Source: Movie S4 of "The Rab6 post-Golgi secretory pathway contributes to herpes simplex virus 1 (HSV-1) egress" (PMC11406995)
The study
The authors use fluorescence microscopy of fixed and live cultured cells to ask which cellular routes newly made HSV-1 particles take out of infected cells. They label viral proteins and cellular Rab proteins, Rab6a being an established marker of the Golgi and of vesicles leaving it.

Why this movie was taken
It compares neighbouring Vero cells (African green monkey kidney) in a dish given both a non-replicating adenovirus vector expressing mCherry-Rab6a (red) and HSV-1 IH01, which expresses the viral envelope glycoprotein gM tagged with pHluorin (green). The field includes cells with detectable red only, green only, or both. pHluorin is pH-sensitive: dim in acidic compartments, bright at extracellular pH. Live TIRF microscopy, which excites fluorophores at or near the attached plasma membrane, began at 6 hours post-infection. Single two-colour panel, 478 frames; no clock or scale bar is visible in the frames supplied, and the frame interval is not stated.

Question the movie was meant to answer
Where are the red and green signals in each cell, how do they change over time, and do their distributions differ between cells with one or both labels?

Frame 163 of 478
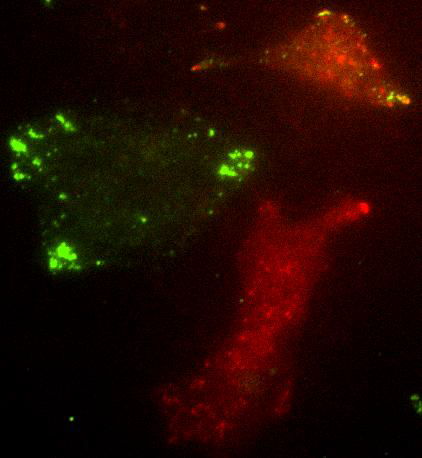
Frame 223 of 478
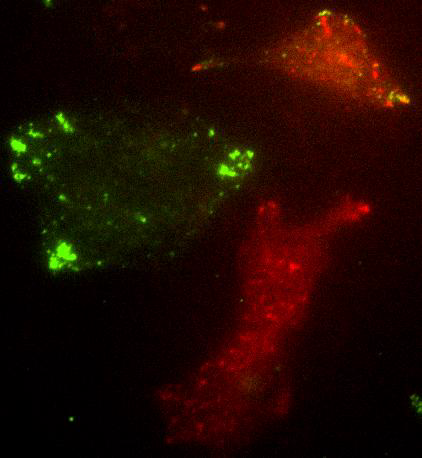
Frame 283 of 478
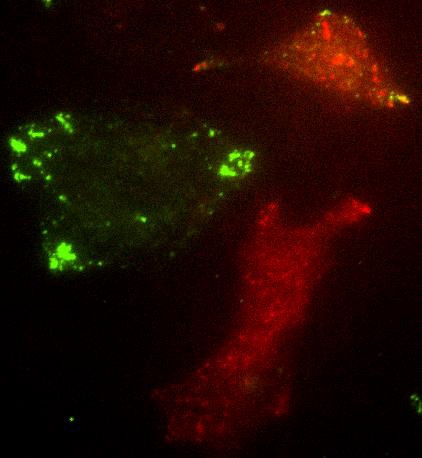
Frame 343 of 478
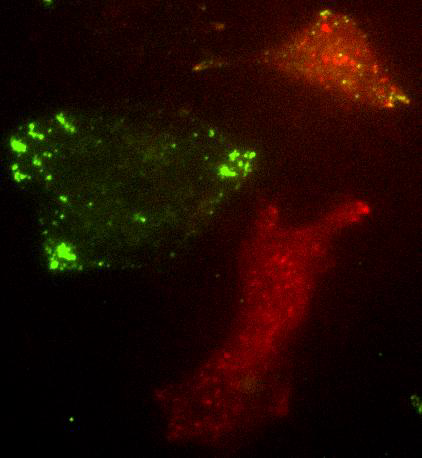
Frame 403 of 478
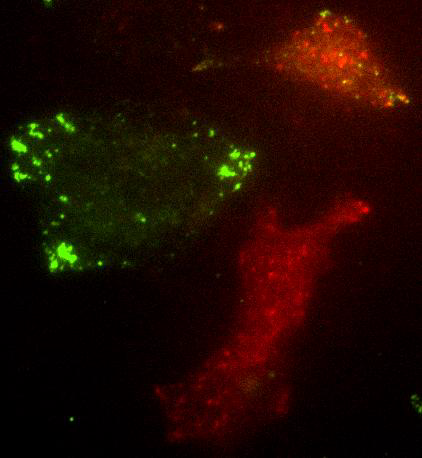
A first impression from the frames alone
GM gains bunch together in time, in two separate infected cells. Seen in frames: the doubly labelled cell gains lasting gM spots at frames 290, 301 and 307, with two fainter ones strengthening at about 294 to 303. Its other noted gains are spread singly over the remaining frames. Between 287 and 314 its body changes from nearly free of bright gM to several fixed spots. The gM-only cell shows abrupt gains at 281, 307 and 313. Inference: release may come in bursts, for instance when a batch of carriers matures or cortical actin opens locally, and a shared stimulus in the dish could align two cells. A small focus or TIRF-angle change could also reveal particles already present, and uneven scrutiny of the movie could create the apparent bunching.

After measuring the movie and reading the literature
Virus release bunching: not in two cells
Single viral spots do switch on abruptly in both infected cells, but only one of the two cells shows a run of them (five in about 3 seconds), that run is borderline against chance, and the two cells are not in step.

The first reader saw lasting gM spots switch on between frames 281 and 314 in two infected cells and proposed bursts of release, perhaps shared across the dish. The mechanism cannot be tested here: the movie has no actin, calcium or capsid marker and one candidate burst. What can be tested is timing.

The spots are real. In the doubly labelled cell five sites step up at about 290-292, 294, 298-300, 301 and 307, and last; two were already faintly visible. In the gM-only cell, the gains at 281 and 307 are second steps on spots lit earlier, and that near 313 climbs in stages. The step-and-fade shape is what the authors call exocytosis. The glass-bound particle and background stay level and the steps fall on different frames, so focus or illumination is unlikely.

Bunching is borderline in one of two cells. Automatic detection found 25 steps in the doubly labelled cell, five in the window against 1.9 expected, and 36 in the gM-only cell, three against 2.8. If the window had been fixed beforehand, the doubly labelled cell would reach p = 0.006-0.048. It was not. Allowing for position, length and brightness threshold gives 0.07, and 0.62 for the gM-only cell; pooled, 0.29; without the two already-visible spots, 0.49. Restricting to the cell interior, where the reader looked, gives 0.056-0.077. By eye, 8 of about 13 clear isolated steps lie in frames 278-307, which keeps a single-cell burst open.

The two-cell claim fails: steps coincide no more than time-shifted copies do. Nearby sites do not fire together, and 29 in-cell steps in Movie S6 show no bunching. Injected steps were recovered at 69-100% in every quarter, so the test was not blind. The run spans about 3 s if the supplement's 1:26 applies. A quieter spell follows, noticed afterwards and weaker with the second detector.

The source paper reports single events and averages them aligned to event time, which removes real timing; no rate or bunching analysis appears in the text or Figs 5-9 that I examined. The nearest paper, PMC10883806, already reports particles leaving one at a time in this assay. Only timing would be new, and one cell cannot establish it. Many cells and longer recordings are needed. Score low.

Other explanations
(1) Real short burst in the DL cell only, ~17%. For: 5 of 25 steps within 16 frames, bright-threshold p 0.025, 8 of about 13 clear isolated steps in 278-307, few afterwards. Against: corrected p 0.056-0.09, falls to 0.49 without the two already-visible spots, one cell and one episode. (2) Shared stimulus aligning both cells, ~2%. Against: gM-only 3 (or 4 with frame 280) vs 2.8 expected; no cross-correlation. For: pooled fixed-window p 0.02 at bright thresholds, carried by the DL cell. (3) Focus or TIRF-angle shift, ~2%. Against: glass particle and background level, steps on different frames. For: one fixed gM-only spot brightens ~7% at 281-290. (4) Particle movement or cluster flicker counted as release, ~4%. For: some gM-only events flicker (282 at y169 x208; 314 at y261 x126) and some detections are cluster changes. Against: the five DL spots are compact and stay put.

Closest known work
Nearest: PMC10883806 (opened by keyword). Same: gM-pHluorin TIRF in Vero cells, particles released singly, several events in 4:01 min, clustered in space. Differs: no test of timing in the passages read. What would be new is only bunching in time, which is not established here. Also opened by keyword: PMC4256261 (PRV, simultaneous release of several seen only a few times among thousands of events), PMC11023632 (PRV in neurons, events not linked to local calcium), PMC4959669 (PRV, constitutive secretion, no burst statistics in passages returned). Searches on temporal clustering found no matching paper.

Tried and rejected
Loose step detector: gains equal losses, dominated by moving spots and cluster flicker, discarded. Dark-before detector: misses steps on visible spots, so a clean-step detector was added. Drift, duplicates, focus and illumination rejected. Rab6a arrival: red steps are largely green bleed-through (red/green slope 0.49 in gM-only, 0.45 in DL); corrected red shows no clear rise before any of the five, but is higher 1-6 s after 294 and late after 307, so no conclusion on carriers. Cluster-brightness filter: removes bunch members, rejected.

